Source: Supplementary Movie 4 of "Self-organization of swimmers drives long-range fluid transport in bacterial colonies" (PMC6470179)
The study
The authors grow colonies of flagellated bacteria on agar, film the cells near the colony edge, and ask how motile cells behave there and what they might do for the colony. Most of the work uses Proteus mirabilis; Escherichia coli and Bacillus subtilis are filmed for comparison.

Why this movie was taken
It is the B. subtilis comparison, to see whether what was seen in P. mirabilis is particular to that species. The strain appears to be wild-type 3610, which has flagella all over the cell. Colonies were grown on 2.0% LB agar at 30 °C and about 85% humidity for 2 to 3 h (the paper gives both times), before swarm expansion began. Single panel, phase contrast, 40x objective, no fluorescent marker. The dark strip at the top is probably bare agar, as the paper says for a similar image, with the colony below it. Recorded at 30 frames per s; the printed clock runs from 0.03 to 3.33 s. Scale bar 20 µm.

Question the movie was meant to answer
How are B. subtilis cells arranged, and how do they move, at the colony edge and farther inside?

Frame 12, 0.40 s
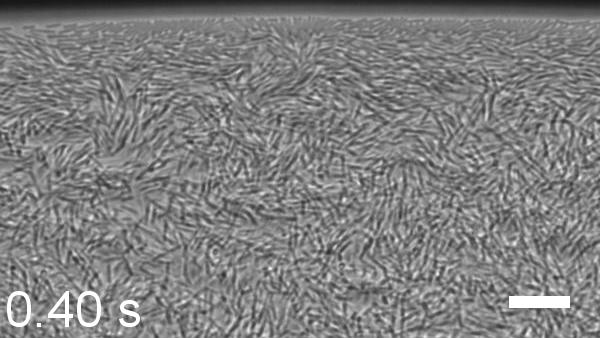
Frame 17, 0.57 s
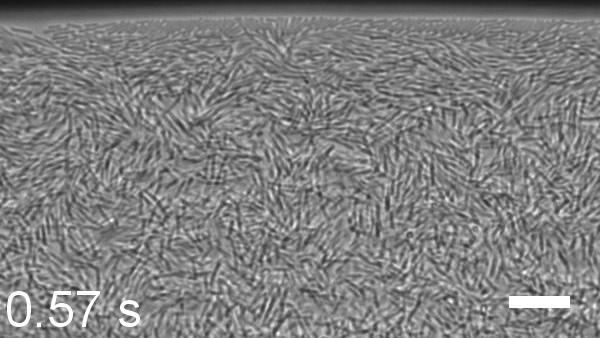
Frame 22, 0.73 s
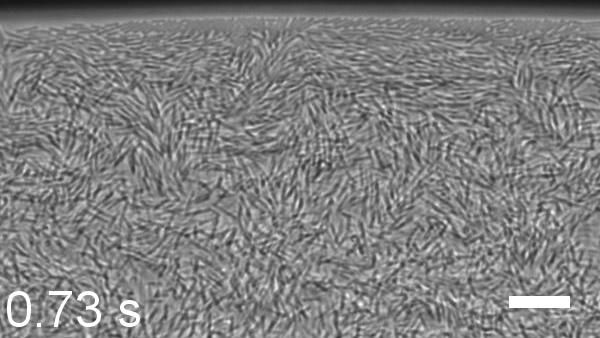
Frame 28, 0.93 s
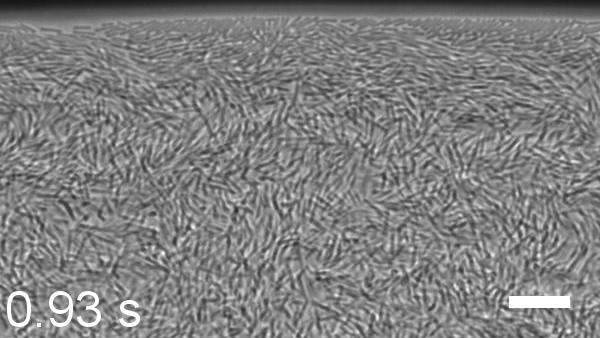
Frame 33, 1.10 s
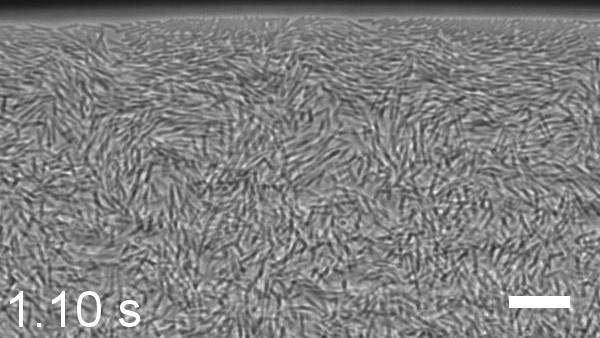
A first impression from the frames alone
Steep streams keep re-forming at nearly the same place along the edge. Steep or splayed bundles appear within a strip roughly 20 to 25 µm wide along the edge at about 0.40, 0.73, 1.1 to 1.4, 2.13, 2.57 and 3.1 to 3.3 s, with disorder or other orientations between them. The notes describe each separately. Cells near the rim travel tens of µm/s, so a group carried along by the current should have moved away between events. Several of these streams run mainly inward. Inference: this may be a quasi-fixed exchange port that drains rim cells into the interior, set by agar or film relief, by slightly different border curvature, or by a standing vortex pattern. Chance recurrence in 3.3 s is a real alternative, and a pinned site would matter because it would couple edge transport to the interior.

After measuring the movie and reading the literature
Steep cell streams cluster briefly near one spot
In one 3.3-second film of a Bacillus subtilis colony edge, bundles of cells turned across the edge are commonest in one stretch about 30 µm wide, but most of this comes from two slow-moving patches in a single field, too few to show a fixed site, and no inward drain was found.

What could not be tested comes first: whether the site lasts beyond 3.3 s, whether film or agar relief sets it, and whether single cells move inward there. There is one wild-type B. subtilis clip.

Cells in the outer 10 µm of the colony mostly run along the edge. Behind them lies a dense, restless layer in which bundles turn steeply across it. The first reader saw such bundles re-form in one left-hand stretch and proposed a port draining rim cells inward.

A positional excess is there. At 20-50 µm depth, the strip at x = 24-46 µm is steep in 45% of frames and its neighbour in 30%, against 0-13% in seven other strips. Position-shuffling seldom reproduces this (p at most 0.004), even after dropping any one of four episodes (p at most 0.006).

But it is not six re-formations. Linked in space and time, most of the excess is two long patches out of 11 in the field, frames 6-50 and 64-100, each drifting about 4 µm/s. They wax and wane inside a stretch about 33 µm wide. Two patches sharing a place is not rare by chance. The middle third of the film favours another place, and the halves agree only at p = 0.08. The second half alone gives p = 0.03-0.10, and a longer true correlation time removes significance.

The interpretation is not supported. The argument that groups should be swept away holds for the rim; here the mean along-edge drift is 0.5-4 µm/s. Drainage is not shown: pooled motion in steep bundles is balanced at 20-50 µm (0.002, CI -0.019 to 0.019). Hand-picked events lean inward in 10 of 11, and one of ten bands is inward, but deep velocities are barely resolved, so a drain is not excluded. No static texture marks the site.

None of three other edge movies repeats it at this depth. Smooth-swimming B. subtilis shows no place preference there over 6.7 s, although one 3.3 s window does nominally, and sites lasting seconds appear at 12-20 µm. This fits both chance and a slow pattern.

The paper holds the ingredients: transient jets and vortices, non-tangential flow in a 10-s B. subtilis average, and fixed inward conduits in P. mirabilis. Swarm defects with lifetimes near 1 s are published.

Verdict: two slow steep patches in one field, most likely ordinary fluctuations. A vortex pattern lasting seconds is possible; the drain is unsupported inference.

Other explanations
1. A quasi-stationary vortex or bend pattern lasting seconds. About 18%. For: both largest patches are slow (-4 µm/s) and left; the excess is in both halves; the paper's 10-s B. subtilis average keeps non-tangential flow; Movie 5 has sites lasting seconds at 12-20 µm. Against: n = 2 patches, half-to-half p = 0.08, other place in the middle third. Vortices were not measured.

2. Site pinned by agar or film relief, or border shape. About 4%. Against: no static texture at the site (half-to-half r = -0.16; 0.05 for the band), smooth border. Not excluded: transparent relief and film height, unmeasured.

3. Port draining rim cells inward. About 2%. For: 10 of 11 hand-picked left events have a slightly larger inward lobe; x = 24-60 µm at 50-75 µm depth is inward (0.052, CI 0.016 to 0.071), 1 of 10 bands. Against: at 20-50 µm the asymmetry is 0.002 (CI -0.019 to 0.019) and changes sign; mean radial velocity in the strip +1.5 µm/s against -7.0 to +1.3 elsewhere. Velocity is poorly resolved deeper than 12 µm (12-27% vector agreement against 6-13% for mismatched frames), so absence is not shown.

4. A patch carried in along the edge. Contributes in part: a feature at 12-20 µm depth moves left from about 165 to 55 µm between 1.5 and 3.0 s and arrives near the site (read from the plot); but the frames 64-100 patch was already present.

5. Imaging artefact. Under 1%.

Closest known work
Nearest opened: PMC6470179 (source). Same: transient jets and vortices of tens of µm (review file), non-tangential flow left in a 10-s B. subtilis average, and inward conduits. Differs: conduits are in P. mirabilis, last hours, and are bounded by sessile cells. What is left as new: only a place preference of steep patches over 3.3 s in one B. subtilis field.

PMC11135144 (opened, passages): topological defects in swarms, lifetime of order 1 s, with local inflow at -1/2 defects. Same: short-lived bend/splay with local flow, comparable lifetime. Differs: no pinned sites in the passages read.

PMC4613199 (opened, passages): B. subtilis swarm flow with micro-vortices, also near the edge. Differs: beads over minutes; no recurring site in the passages read.

PMC6203773 (abstract only): pillars pin B. subtilis vortices into a lattice. Differs: visible imposed structures.

PMC9633063 (abstract only): self-organised transport canals in P. aeruginosa colonies. Differs: large open channels.

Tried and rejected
- Inward flux by particle velocimetry: recovers the rim current (+29.5 µm/s; paper's peak about 24) but fails deeper than about 12 µm.
- Lobe-asymmetry test for inward motion: null in the main depth band.
- Static-relief test: nothing at the site; the same measure reads 0.75-0.93 in Movies 1 and 3, so it can detect static structure.
- First recurrence test on other movies was spoiled by the Movie 5 clock and a wrong Movie 3 scale; redone.
- Leave-one-episode-out: excess survives single drops by the maximum statistic, but weakens to p = 0.03 without both main episodes.
- My earlier reading, many brief independent jets, was corrected: space-time linking gives two slow patches.
- Rim fan at x = 80-100 µm, depth 3-12 µm, about 1.5 s: a separate feature.
- Movie 6 (suspension drop, sparse cells) and Movie 12 (bead conduit): opened, unsuitable.
- My first draft called MOESM9 Movie 9; it is Movie 6.

